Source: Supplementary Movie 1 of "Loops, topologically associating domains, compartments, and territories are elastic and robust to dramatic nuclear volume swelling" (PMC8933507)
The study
The authors isolate nuclei from human cells, stick them to coated glass-bottom dishes and change the salt around them, using imaging and genome-wide contact mapping (Hi-C) to ask how chromatin and chromosome organisation respond.

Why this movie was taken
It follows one isolated nucleus live through the buffer change. The nucleus is from GM12878, a human lymphoblastoid line, and was immunostained without fixation for H3K9Ac, a histone mark of active chromatin (green, fluorescent secondary antibody). The film starts in 1x HBSS, which has physiological levels of sodium and magnesium. Two washes of EDTA in HEPES buffer, without these cations, are then added; EDTA chelates remaining magnesium. The frames in which the washes are added are not stated. Single panel, one frame every 10 s, 11 frames (about 10 distinct), no printed clock. Printed scale bar 5 µm. Whether each frame is a single optical section or a projection is not stated.

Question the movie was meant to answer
Do the size and shape of the nucleus and the H3K9Ac staining change when the buffer is exchanged, and if so how and how fast?

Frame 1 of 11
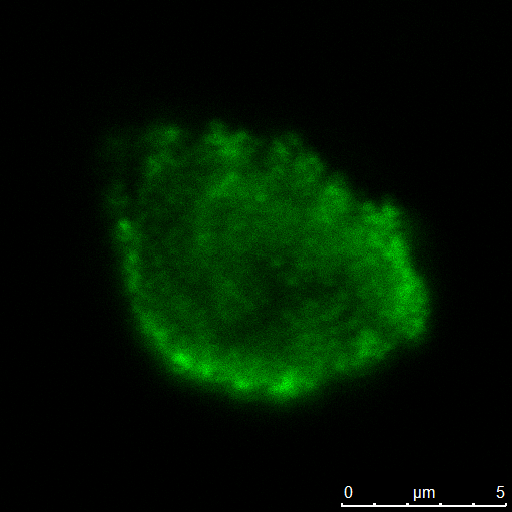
This is a nucleus stripped of its cell, so its chromatin now answers to the bath rather than to cytoplasm. DNA is a strongly charged polyanion that histones only partly neutralise; sodium screens the remaining charge, and magnesium bridges neighbouring nucleosome fibres, holding chromatin compact, while the lamina and envelope resist expansion. In permeabilised HeLa cells, added magnesium compacts chromatin and excess EDTA largely reverses this (PMC3694102). Small ions pass readily through nuclear pores, so replacing HBSS with EDTA in HEPES should strengthen repulsion within the chromatin and draw in water. Acetylation of H3K9 removes a positive charge from the histone tail and marks active promoters and enhancers; the antibody reports where that chromatin lies, not transcription itself.

The nucleus appears to be in its compact starting state, presumably still in HBSS. It is roughly 11.5 by 8.5 µm along its own axes, lopsided, with a lumpy border along one side. H3K9Ac signal is concentrated in clumps and a broken rim at the periphery, with weaker, grainy signal inside and a dim central region, possibly nucleolar. In most mammalian nuclei euchromatin lies inside and heterochromatin at the edge (PMC7809488), so this rim is notable. It may reflect active chromatin displaced outward, or antibody that penetrated the dense, unfixed interior poorly; this frame cannot separate them.

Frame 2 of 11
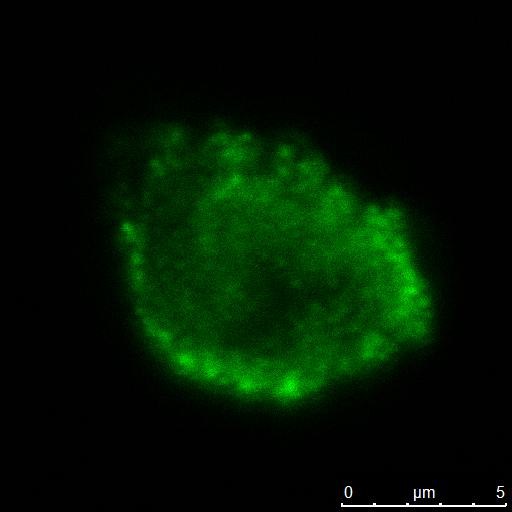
The nucleus has not swollen over these 10 s, so its chromatin is still held compact. The whole body moved sideways by about 0.15 µm, with opposite borders and the bright H3K9Ac clumps shifting the same way by similar amounts. Expansion would instead push opposite edges apart and widen the gaps between clumps. This is probably slight drift or rocking on the coated dish, perhaps from fluid movement, and it does not by itself show that a wash has arrived.

The same peripheral clumps and dim central region persist, so the acetylated chromatin keeps its neighbours and has not dispersed. Small differences in clump sharpness along the lumpy border could be local chromatin motion or a slight change of focus. Either the nucleus is still in HBSS, with sodium and magnesium still screening and bridging its DNA, or any exchange has not yet lowered cations enough to loosen it. These two frames make a useful baseline for later changes.

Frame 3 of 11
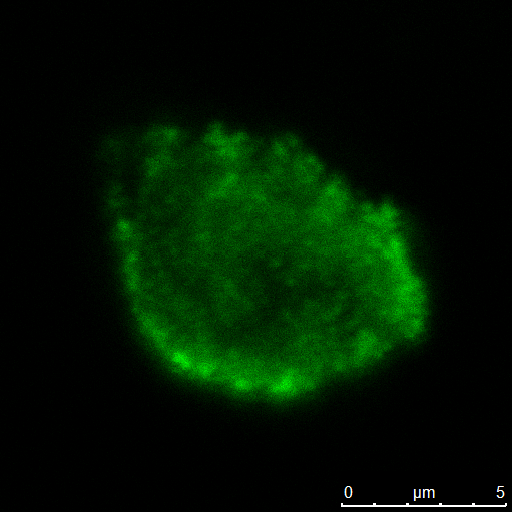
The nucleus is still compact 20 s into the film, with no swelling: its outlined area has changed by less than half a percent. The small sideways displacement of frame 2 is undone, and the whole body sits within about 0.02 µm of its frame 1 position. A nucleus carried by flow would not be expected to come back so exactly; slight rocking or jitter of the dish would do it, and so would a frame shown out of sequence. Cation-dependent packing therefore still appears intact, or any salt loss is too small to show at this scale.

The acetylated chromatin has likewise returned to its frame 1 pattern. H3K9Ac clumps on the lumpy border, the smoother band along one flank and the dim centre all match frame 1 more closely than frame 2, so the small differences seen at frame 2 were a passing change of level or tilt, not local loosening of chromatin. Because the clumps reappear in the same places with the same neighbours, the active chromatin behaves as a fixed pattern in a compact gel on this timescale.

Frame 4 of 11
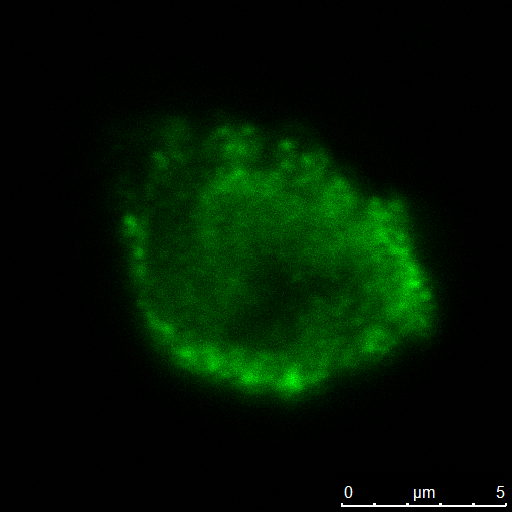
The nucleus is still not swelling at about 30 s, so its chromatin network has not visibly given way to charge repulsion. It shifted as a body by roughly 0.25 µm, with clumps on the smooth border, the lumpy border and both flanks all moving the same way. Its outlined area stays within about 1% of the start, so the inward step of one border and the outward step of the opposite one are drift, not compression or expansion.

What did change is the texture of the acetylated chromatin. Bands at the margin resolve into separate H3K9Ac spots, the dim centre is darker, and the rim stands out less from the rest of the interior. The pattern resembles frame 2, taken a little further, much more than it resembles frame 3. Chromatin could be rearranging locally as ions change, but the nucleus probably tilted or shifted in height, bringing a slightly different level into focus, since the main rim clumps keep their order and neighbours and the size is unchanged. Whether a wash has arrived remains unclear.

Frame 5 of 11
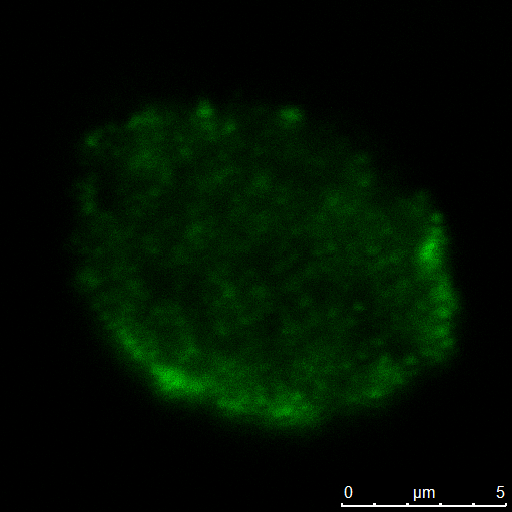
The nucleus is now swollen: one 10 s interval after the compact state it has gone from about 11.5 by 8.7 µm to about 13.4 by 10.2 µm, roughly 40% more outlined area. Opposite borders moved apart, unlike the earlier whole-body shifts, so drift cannot explain this. An EDTA wash has probably arrived. With sodium diluted and magnesium chelated, DNA charges would repel one another, and the chromatin gel would take up water and press on the lamina. Ions cross a nucleus this size in well under a second, so fluid mixing and gel expansion probably set the pace.

Swelling is close to even: the chromatin stretches by about a quarter along both axes, so the elongation hardly changes, though the flank with the sparse rim reached somewhat farther out. The lumpy border smooths, perhaps as slack envelope unfolds.

H3K9Ac signal falls to about half its mean brightness, the interior is more evenly grainy, and the dim centre is less distinct. If height grew in proportion, dilution alone would leave about 60%, so it could explain most of the fall; focus change, bleaching or antibody loss could supply the rest. The rim dims less than the interior, so peripheral enrichment is stronger than before, not erased.

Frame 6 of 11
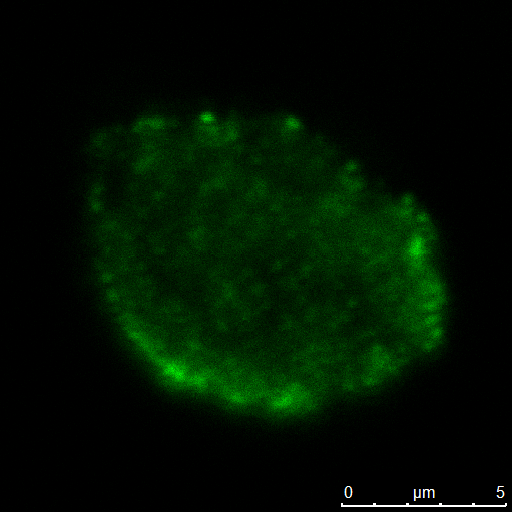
The nucleus as shown is smaller again, about 12.8 by 9.6 µm: a tenth less outlined area than at frame 5, but still about a quarter above the compact state. H3K9Ac clumps on all sides lie about 0.2 to 0.4 µm farther in, and recognisable interior spots are drawn toward the middle in proportion, so this is a difference in the size of the chromatin body, not drift.

The rim clumps keep their order and neighbours, so the chromatin behaves as a connected gel that changes volume without its acetylated regions being scrambled. The rim and interior are brighter, as more concentrated chromatin would be, and clumps along the once lumpy border that had faded at frame 5 are clear again.

This could be a real, reversible recoil: cations from the HBSS mixing back, or a stretched lamina pulling back after an overshoot. But in size, brightness and the strength of its border clumps the nucleus sits between frames 4 and 5, just as an earlier moment of one continuous swelling would look if it were shown late. Frame 3, which matched frame 1 better than frame 2, also looked misplaced. I would therefore not take contraction as established. A gain in height while narrowing is also possible.

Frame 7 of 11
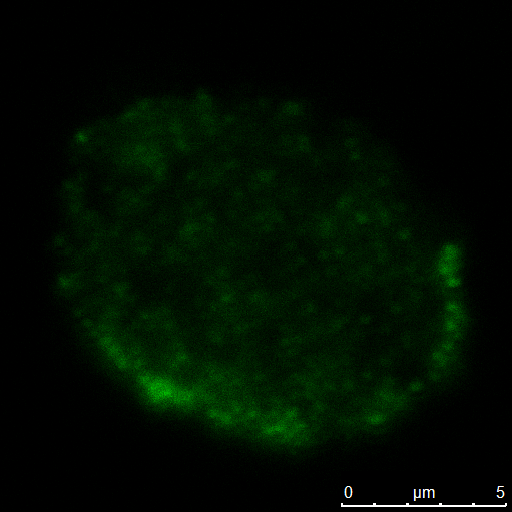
The nucleus is more swollen than at any earlier frame, about 14.3 by 11 µm. Its outlined area is about 30% above frame 6, 16% above frame 5 and some 65% above the start. H3K9Ac clumps on opposite borders lie 0.4 to 1 µm farther out than at frame 6, so the chromatin body itself expanded; it also turned by about 2°. The second EDTA wash may have arrived, or the first may still be mixing in, lowering cation screening and bridging further. Either way the envelope had not reached its limit at frame 5, and any contraction at frame 6, if real, was temporary.

The acetylated chromatin thins as it spreads: the interior is dimmer with scattered small spots, and one flank's broad band is now a narrow row of separated clumps. Dilution in a stretched gel fits, though the signal has fallen further than even swelling alone predicts, so bleaching, focus or antibody loss probably adds to it. Rim patches on the smooth border keep their order, so the network still appears connected, but clumps along the formerly lumpy border have largely faded, making the response uneven.

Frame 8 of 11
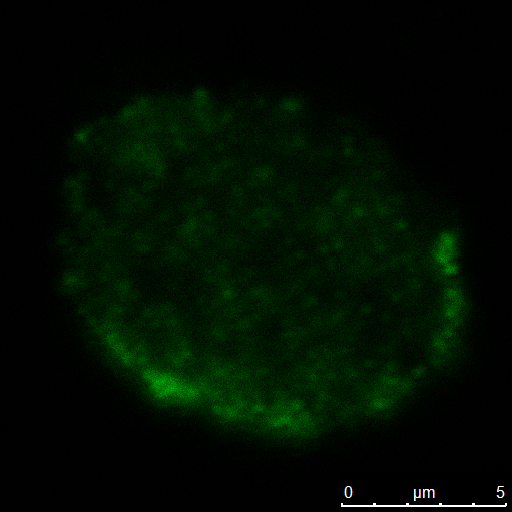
The nucleus has stopped expanding as displayed and is marginally smaller, staying far larger than at the start. Its length and width are each only about 1–1.5% below frame 7, some 2–3% in outlined area, roughly a quarter of the decrease at frame 6. Most of the visible clump motion comes from the whole body, which slid by about 0.2 µm and turned back by about 1.5°. That slide explains why clumps along the smooth border move toward the opposite border while the opposite border does not move in; no adhesion to the dish need be invoked.

So small a decrease could be a stretched gel and lamina settling after an overshoot, residual cations mixing back, or a small change in nuclear height. As at frame 6, it could also be an earlier stage of the swelling shown late, since its size and brightness fall between frames 5 and 7. The frame alone cannot decide, and it adds little to the case for a true recoil.

The acetylated chromatin did not regain its starting pattern. Rim clumps and several interior spots keep their order, and the interior stays thinly grainy, so the network remains connected and mostly decondensed.

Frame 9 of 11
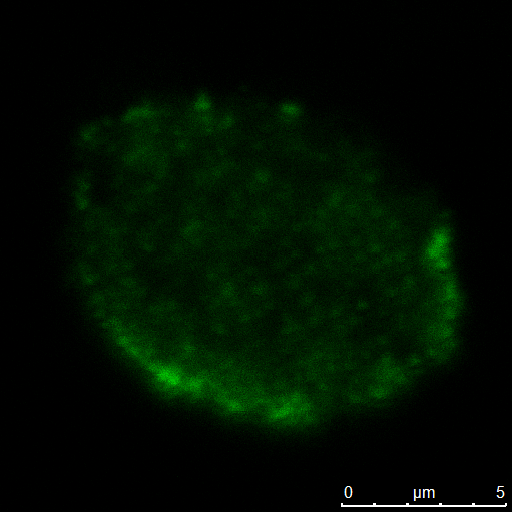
The nucleus appears smaller on every side, about 13.7 by 10.4 µm, some 7–8% less outlined area than at frame 8 but still roughly half again larger than at the start. Rim clumps lie farther in on all borders, and interior spots nearer the centre moved less, as in a connected gel changing volume nearly evenly.

A simple elastic rebound should slow down, yet this step is about three times the last one. Residual cations mixing back and restoring some screening could do it, but no returning salt is visible. The more telling comparison is with frame 5: the nucleus is only about 5% larger in area than it was then, and its spots, with size and position set aside, match frame 5 better than frame 8. A gel that retraces its swelling faithfully could pass through the same state again; a frame displayed after its true place in one continuous swelling would look identical. With frames 3, 6 and 8 also fitting better earlier in the sequence, I now favour misordered display over repeated contraction, without being able to prove it.

Acetylated chromatin forms a brighter, more continuous band along the smooth border, as less diluted chromatin would, while the interior stays thin and grainy, so it remains mostly decondensed.

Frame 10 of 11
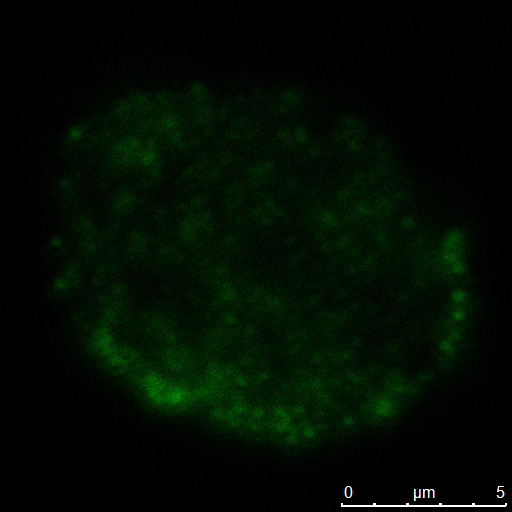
The nucleus reaches its largest size so far, about 14.5 by 11.3 µm, roughly 70% above its starting outlined area. That is about 15–17% above frame 9 but only 4–5% above frame 7, its previous maximum. H3K9Ac clumps lie farther out on every border, so the chromatin body expanded rather than drifted.

Read as displayed, this is a third expansion after only two washes, which would need uneven mixing or an overshoot and re-swelling. Read by resemblance, it follows frames 7 and 8 as a small further step: the spots match those frames far better than frame 9. The nucleus then swells only once, quickly at first and more slowly as it grows, as a gel nearing its osmotic balance or meeting a stiffening lamina would. I think this single swelling more likely, and my link between frame 7 and the second wash is correspondingly weak.

The acetylated chromatin is dimmer still, and its band along the smooth border and nearby flank is broken into separate spots. Stretching and dilution suit this, although the signal is below what even dilution predicts, so bleaching, focus or antibody loss probably contributes. Peripheral enrichment persists, but is less marked than when swelling began.

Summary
An isolated nucleus behaves as a charged chromatin gel inside a stretchable lamina and envelope. Sodium screens DNA's charge and magnesium bridges nucleosome fibres. Removing both should strengthen repulsion and draw in water. For the first four frames the nucleus stayed compact, about 11.5 by 8.7 µm, showing only small whole-body shifts and changes of texture. It was about 40% larger in outlined area at frame 5. As displayed it then reads about 25% above the start at frame 6, 65% at frame 7, 60% at frame 8, 50% at frame 9 and 70% at frames 10 and 11, the last two differing by only about 1%.

These reversals may not be real. Frames 3, 6, 8 and 9 each resemble an earlier moment better than their neighbours. Read as 1, 3, 2, 4, 6, 5, 9, 8, 7, 10, 11, swelling becomes a single smooth rise that slows, and H3K9Ac brightness falls steadily. The order within the compact frames is less certain.

The irregular border smoothed. H3K9Ac clumps became dimmer, separated spots, but many rim clumps kept their order, so the chromatin probably remained a connected network. Even swelling in height as well as width could explain most of the dimming, with bleaching, focus or antibody loss adding to it. The movie shows neither ion levels nor transcription.

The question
Yes: the nucleus enlarged by about 70% in outlined area, or a quarter to a third in each direction, with a smoother border but almost unchanged elongation. H3K9Ac staining dropped to about a third of its mean brightness and became grainier and less clumped, especially inside and along the formerly lumpy border. Peripheral enrichment relative to the interior rose when swelling began, then eased, and was never lost. Swelling appears between frames 4 and 5 as displayed, and is nearly complete within tens of seconds. If the order is scrambled, exact times for individual steps cannot be read, but the whole rise still fits within about a minute.

The movie answers this partly. The size change is clear, but linking it to the buffer is an inference, since wash times are unmarked and there is no control. One nucleus, with unknown height, cannot give true volume, the delay after washing, or typical behaviour.

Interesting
Does the nucleus swell once or three times? Displayed order gives three expansions with recoils although only two washes were added; resemblance order gives one. I favour the single swelling, because frame 9 matches frame 5 better than frame 8 even with size and position set aside, but a faithfully reversible gel could look the same. The original time-stamped file would settle it. If recoils survive, fast z-stacks in a flow chamber with a tracer dye would test mixing and height change.

What ends the swelling? In the single-rise reading the steps shrink as the nucleus grows. Osmotic balance could do this, or the lamina, which stiffens nuclei at long extensions in micromanipulation experiments (PMC13640706). Comparing nuclei with and without lamin A/C in the same buffer would separate these.

H3K9Ac stayed enriched at the rim, where many nuclei hold poorly acetylated chromatin. Poor antibody penetration seems as likely as true displacement. The lumpy border also lost most of its clumps while the smooth border kept bright patches, so lamina tethering, envelope slack or antibody crosslinking may differ locally. I am fairly sure of the pattern and unsure of its cause. A small nanobody or monovalent Fab with DNA and lamin labels, followed by return to HBSS, would test whether these patches are tethered and whether the change reverses.

